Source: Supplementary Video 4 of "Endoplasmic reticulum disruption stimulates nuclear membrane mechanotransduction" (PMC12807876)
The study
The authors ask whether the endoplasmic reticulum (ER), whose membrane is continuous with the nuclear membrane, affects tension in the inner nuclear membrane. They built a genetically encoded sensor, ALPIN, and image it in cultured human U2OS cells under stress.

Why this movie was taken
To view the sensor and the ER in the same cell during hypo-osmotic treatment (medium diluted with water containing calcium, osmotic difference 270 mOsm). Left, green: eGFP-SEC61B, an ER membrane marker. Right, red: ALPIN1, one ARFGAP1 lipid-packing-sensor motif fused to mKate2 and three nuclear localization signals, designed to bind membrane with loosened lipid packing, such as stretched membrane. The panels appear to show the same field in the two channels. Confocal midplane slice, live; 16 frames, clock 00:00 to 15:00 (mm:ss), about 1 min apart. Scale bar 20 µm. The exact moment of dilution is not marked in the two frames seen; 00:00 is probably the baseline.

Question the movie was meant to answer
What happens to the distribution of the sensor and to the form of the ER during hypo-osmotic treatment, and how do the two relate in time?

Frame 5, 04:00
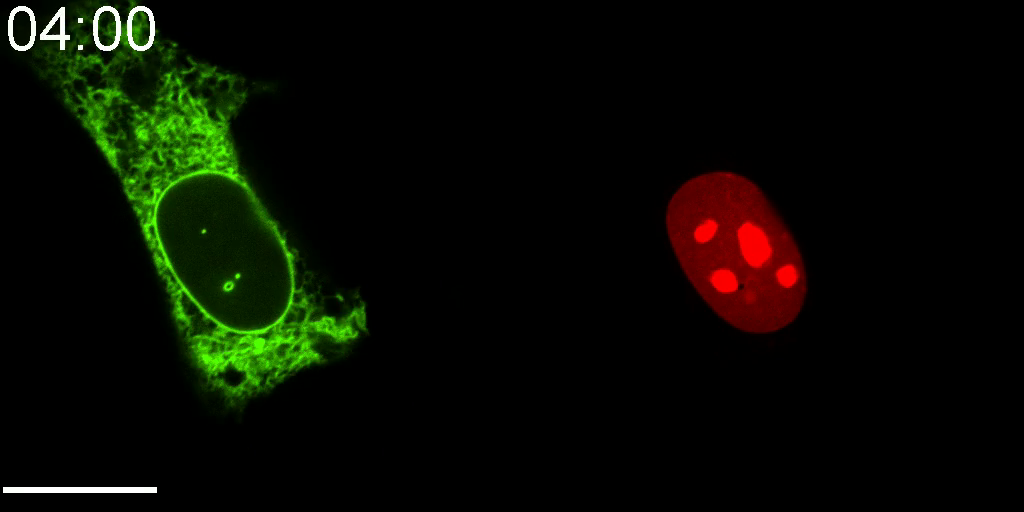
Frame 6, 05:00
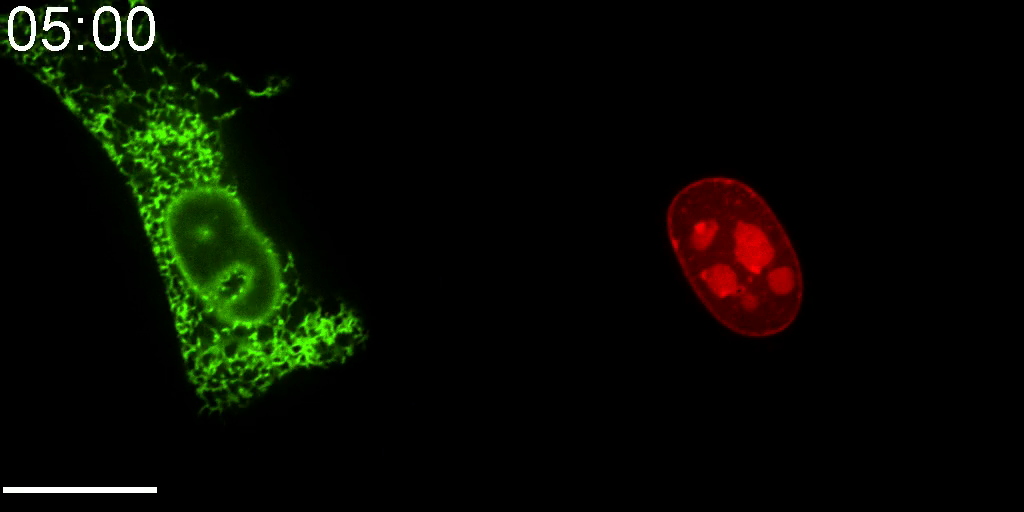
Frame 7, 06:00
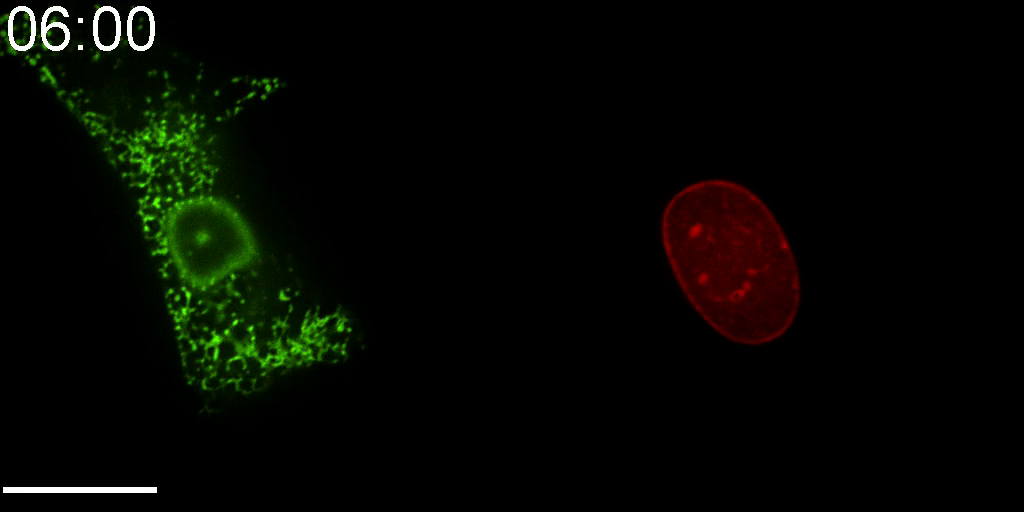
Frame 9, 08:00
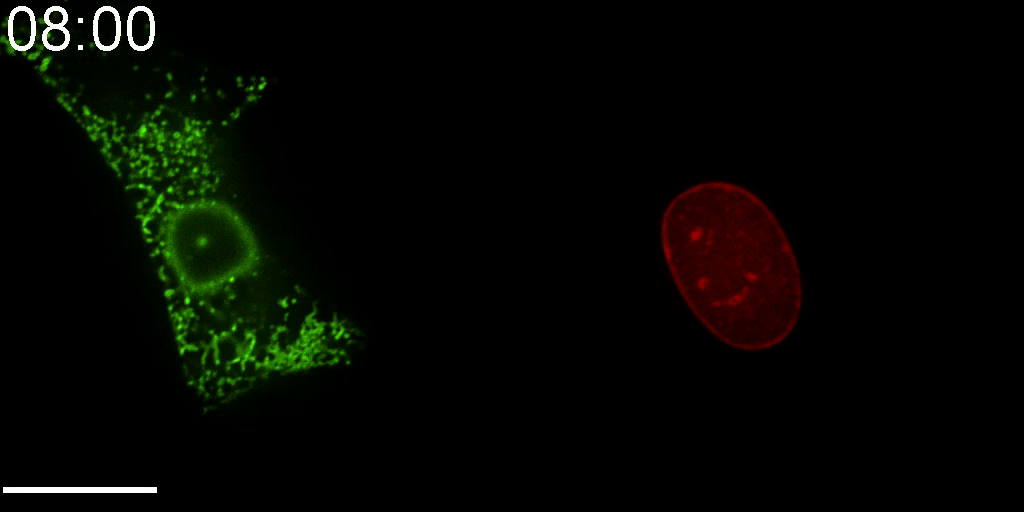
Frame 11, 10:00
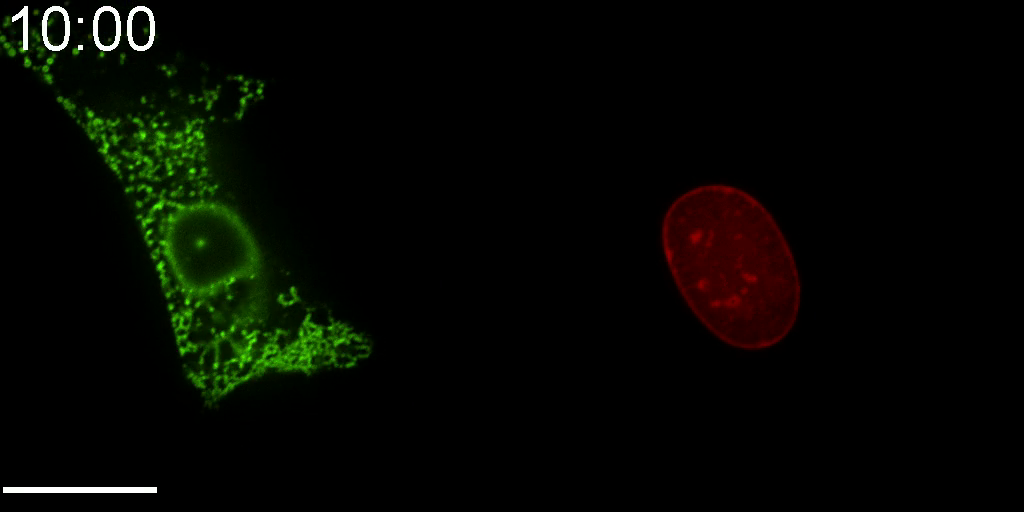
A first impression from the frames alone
The ALPIN1 rim follows a different path from nuclear size: it appears before visible midplane growth and persists after the section falls below baseline. Seen in frames: the rim is present at 05:00 with no clear enlargement of the section. It is about 1.8-fold over nucleoplasm when the section is enlarged, still about 1.5-fold near baseline size at 12:00, and about 1.2-fold at 15:00 with the section about 10% smaller. At 00:00-04:00 a larger section had no rim. Size alone therefore does not set recruitment. Inference: the envelope may have less usable membrane than before (ER supply cut, or membrane kept in folds), its lipid packing may have changed, dilute ions may strengthen sensor binding, or the nucleus may have grown taller.

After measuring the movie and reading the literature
Membrane sensor outlasts swelling seen in one slice
In one cell given a water shock, a sensor for stretched membrane stayed faintly on the nuclear edge after the imaged slice had shrunk below its starting size; the paper's own volume curve shows that nuclei are on average still swollen then, and also shows a later lag between sensor and volume.

What could not be tested comes first: there is no z-stack of this nucleus, no mutant sensor and no true envelope area, so the cause stays open.

What is seen, in one of one nucleus: ALPIN1 has no rim at 00:00-04:00, a clear rim at 05:00 (peak/nucleoplasm 1.49) with the section 2-3% below the baseline mean, a maximum at 08:00 (1.63; area +7-8%), 1.36 at baseline size at 11:00, and a weak residue at 15:00 (1.06 against 0.96; fitted amplitude 0.60 against about zero) with area 10-11% down. A third edge measure agrees on the late sizes. The two cPLA2 nuclei of Video 1, pooled, repeat the late persistence; in Video 5 the ALPIN2 rim persists but its size could not be measured.

The conclusion is weaker. After shock, rim ratio and area fall together (r = 0.92-0.97), so the oddity is an offset between before and after. Absolute rim signal does not rise; nucleoplasmic loss helps the ratio, a caveat the authors state. The early onset rests on one frame.

Section area is also not volume. The authors' 3D volume, 22 nuclei, is still about 1.35-fold at 15 min by eye and crosses baseline only near 23-25 min. I tried to show the same here by sensor dilution. It suggested a still-swollen nucleus (1.6-fold at 15:00), but it overshoots published volumes, shares a denominator with the ratio, and stays flat in Videos 1 and 5 while their rims fall. That this nucleus grew taller is therefore inferred from the population, about 55%.

A true lag remains: ALPIN1 stays above baseline until about 40 min, after volume has recovered, whereas cPLA2 follows volume. The paper plots this without comment in the text I read, and it argues that ER vesiculation can raise tension without swelling, from permeabilized cells and ferroptosis. Whether ER loss explains the lag is unclear: circularity stays high in ED Fig. 2e but largely recovers by 20 min in Fig. 1b. Slow sensor release or changed packing remain possible.

A caution for users of the movie: after shock the green nuclear ring lies inside the red outline, probably because each channel's slice was chosen separately.

Judgement: a sound observation in one cell, read through a two-dimensional proxy, and mostly contained in the paper's own three-dimensional plot.

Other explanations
1. ER vesiculation removes usable envelope (about 40% as contributor). For: ER already fragmented at 05:00 with the rim; Ca2+ raises ALPIN1 in permeabilized cells without overt swelling (ED 2h: 49 against 55 nuclei; text); ferroptosis shows ALPIN1 rising while volume is flat or falling (Fig. 3c, n = 37). Against: ED 2e keeps ER circularity about 1.5 after ALPIN1 has returned to 1.0. However, Fig. 1b at the same 270 mOsm shows circularity falling from about 1.5 to 1.1 by 20 min, so this objection depends on the dataset.
2. Slow sensor release or changed lipid packing (about 25% as contributor). For: cPLA2 follows volume closely in ED 1c while ALPIN1 lags in ED 2e. Against: cPLA2 also needs Ca2+, so the comparison is confounded.
3. Ratio inflation by nucleoplasmic dilution (about 60% as contributor to magnitude, under 10% as sole cause). For: absolute rim signal does not rise; authors state the caveat. Against: a real peak fits (A/N about 1), and the Lmnb1-normalised ratio rises about 2-fold (n = 17).
4. Dilute ions strengthening binding (under 10%). Against: the rim declines while medium stays dilute; graded binding to PVP dilution in permeabilized cells (Fig. 2f).
5. Plane selection (about 20% as contributor to area). The Methods pick the largest nuclear slice, but whether the movie used that slice is inferred.

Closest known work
PMC12807876 (opened, source paper) is the nearest: same cells, sensor and shock; plots ALPIN1 against 3D volume and argues that ER loss can raise tension without swelling. Left as new: only the one-cell comparison with section area, and naming the lag. PMC11661296 (opened at passages; preprint of the same work): ALPIN leaves the membrane during regulatory volume decrease and ER lipid flow likely attenuates tension with some delay. PMC13530154 (not opened; abstract): amphipathic helices at the inner nuclear membrane and packing defects; different question. Five searches returned no separate study of such hysteresis.

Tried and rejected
A check segmentation cut the nucleus at x<700; a check crop missed it. Step+rim fit areas drop about 8% when a rim appears, so not used for size. My dilution proxy for volume failed its check in Videos 1 and 5 and shares a denominator with the ratio; kept only as weak evidence. ALPIN2 area failed by thresholding and two polar traces, and the -13 to -15% first derived from it is withdrawn. Absolute rim intensity did not follow area as the ratio does (main r = -0.69; ALPIN2 r = 0.17, whose area is unreliable). Separate cPLA2 nuclei by watershed were unstable. Green ring not used for size: different plane.

